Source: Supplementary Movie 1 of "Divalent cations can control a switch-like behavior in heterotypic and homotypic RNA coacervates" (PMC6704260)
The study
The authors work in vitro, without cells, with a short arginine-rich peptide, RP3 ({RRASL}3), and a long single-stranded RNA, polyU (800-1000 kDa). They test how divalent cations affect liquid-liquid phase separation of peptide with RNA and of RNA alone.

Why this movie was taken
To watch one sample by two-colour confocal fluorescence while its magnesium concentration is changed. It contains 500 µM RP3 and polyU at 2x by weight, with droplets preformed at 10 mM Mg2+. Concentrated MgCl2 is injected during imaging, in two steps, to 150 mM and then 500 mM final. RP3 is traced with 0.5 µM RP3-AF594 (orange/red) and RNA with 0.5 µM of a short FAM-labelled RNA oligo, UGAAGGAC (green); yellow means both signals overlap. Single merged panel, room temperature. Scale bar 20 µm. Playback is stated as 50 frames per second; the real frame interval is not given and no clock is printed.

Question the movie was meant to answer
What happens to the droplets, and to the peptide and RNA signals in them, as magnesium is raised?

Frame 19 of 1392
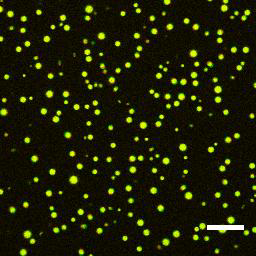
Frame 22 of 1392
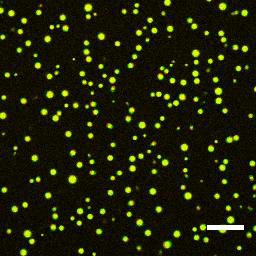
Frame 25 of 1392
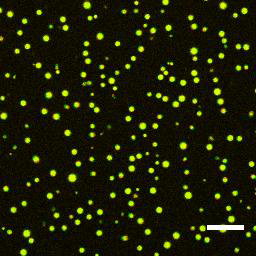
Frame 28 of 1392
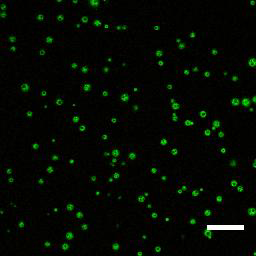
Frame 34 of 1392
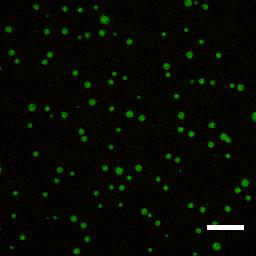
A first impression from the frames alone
Peptide-free RNA bodies appear briefly after the first injection, as if the field crossed the final state and came back. Seen: RP3-AF594 almost vanishes from the bodies by frame 28, yet FAM-rich round bodies persist for some tens of frames and dissolve as the solution haze recovers. Their composition resembles the Mg2+-held RNA droplets seen after about frame 550. Inference: local Mg2+ may have overshot into the RNA-only regime and then fallen to 150 mM, so one droplet would swap peptide scaffolding for Mg2+ scaffolding without first dissolving. Slow escape of entangled polyU is the main alternative. If the swap is real, the peptide-RNA and Mg2+-RNA regimes can be connected through a continuous droplet, which the nominal steps of 10, 150 and 500 mM hide.

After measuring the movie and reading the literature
RNA droplets briefly outlive their peptide after magnesium
In one magnesium injection, peptide-RNA droplets lost nearly all visible peptide within three frames, while round RNA-rich bodies stayed for tens of frames and then dissolved, probably because magnesium was briefly much higher locally than intended.

The decisive tests are missing: the movie has no Mg2+ readout, no droplet can be followed across the injection (registration 0.07), and there is one event. What follows separates what is seen from its cause.

Seen. Within three frames of the first MgCl2 injection, red/green in droplet cores of equal size falls from 0.82 to 0.19. The magnesium-held RNA droplets at the end give 0.19-0.21. About half the bodies remain (195 to 106), rich in the FAM oligo, and all are gone by frame 79. The first reader's observation is real, though 'peptide-free' is an upper claim in a compressed merged movie, and FAM intensity is only half that of the final droplets.

A check without selecting survivors followed 59 isolated bodies. The result is mixed. In 31 bodies with both slopes measurable, area does not fall on average before frame 43, and falls faster later in 31 of 31. That suits a boundary being crossed. But 19 of 59, mostly small, end before frame 46, and total FAM drops about 20% over the same time. Some loss therefore starts at once, as slow RNA escape predicts, although a plume without RNA would also dissolve the smallest droplets.

Cause, untested. The haze between droplets falls to the same floor at both injections here and falls again at the MgCl2 injection in Movie 2. Methods say 2 µL of concentrated MgCl2 was injected during imaging. A brief local overshoot is the simplest reading: at least about 0.8 M at frame 28 if haze is linear. The numbers do not close, however. Haze implies a 2.7-5.7 M stock, which would put the start of shrinkage above the paper's 250-300 mM RNA boundary. RP3-dark droplets expected at 1.5 M were not seen.

Slow polyU escape remains the main rival. Movie 2, where polyU droplets vanish within two frames of EDTA arrival, speaks against it, but in a different sample. New nucleation in the plume is less likely because sizes are unchanged.

In print. The paper shows only end states for this experiment (Fig. 2c). It already reports continuous droplets for Ca2+ (Fig. S7) and peptide-poor RNA droplets at high Mg2+ (Fig. 3a; Table S2). What remains new is the Mg2+ transient itself. I hold overshoot at about 65% and the scaffold swap within one droplet at about 50%. A practical lesson if overshoot is right: frames soon after injection are not at the stated concentration.

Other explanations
1. Slow escape of entangled polyU after fast peptide exit (about 23%). For: peptide 1.9 kDa against RNA 800-1000 kDa; larger bodies last longer (rho 0.43, n=59, p=0.0006); 19 of 59 ended before frame 46 and total FAM fell from the start. Against: no early shrinkage on average in 31 measurable bodies, then faster loss in 31 of 31; and polyU droplets in Movie 2 vanish within 2 frames of EDTA arrival with a haze burst, in a sample with PEG, flow and unknown frame interval.
2. New RNA droplets nucleated in the plume (about 8%). For: frames 25 and 28 do not register. Against: sizes are the same (median 46 vs 45.5 px), whereas after the second injection droplets take hundreds of frames to grow (4 px at frame 250, 38 px at 1381).
3. Focus or buoyancy (about 4%). A rising section also shrinks discs at constant intensity. Against: the field stays empty to frame 196 and bulk turbidity at 150 mM is near zero.
4. Display or codec: not the main cause, since size-matched droplets are compared within one file; small puncta give false ratios (0.7-0.9) and were not used.
5. Optical effect of molar MgCl2 instead of dilution: not excluded for the haze dip, but also requires high local Mg2+.

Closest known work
Nearest opened: PMC6704260 (source). Same molecules; Ca2+ titration (Fig. S7) keeps droplets while peptide signal falls, and Mg2+ RNA droplets are peptide-poor. New here: only the transient in the Mg2+ jump, where the equilibrium path crosses a miscibility window.
PMC9908939 (passages opened): a composition change faster than the condensate's response gives internal structure in poly-rA/PEG and stress-granule condensates. Same: path-dependent state. Differs: no exchange of peptide for Mg2+. It cites Banerjee 2017 on dynamic substructure in RNP droplets, not opened.
Not opened, abstracts only: PMC11276000 (RNA clusters form within protein-RNA condensates by ageing), PMC9828839 (fuel-driven coacervates with transitions seen only under kinetic control), PMC9706566 (Mg2+ polyA condensates without peptide).
Ten searches found no report of this transient; the search covers titles and abstracts of open papers only.

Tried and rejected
General hollowing: rings are visible by eye at frame 28, but the centre/ring index is unchanged (1.9 before, 1.8 after; 3% below 0.9). Mask-wide red/green of small puncta: chroma artefact. Plateau from 75 selected tracks: replaced by an unselected set of 59, which weakened it (19 of 59 end before frame 46). Stock strength from haze: red 2.7-3.3 M and green 4.5-5.7 M disagree, so only ranges are given. Registration across the injection: failed; frames 26-27 not decoded.

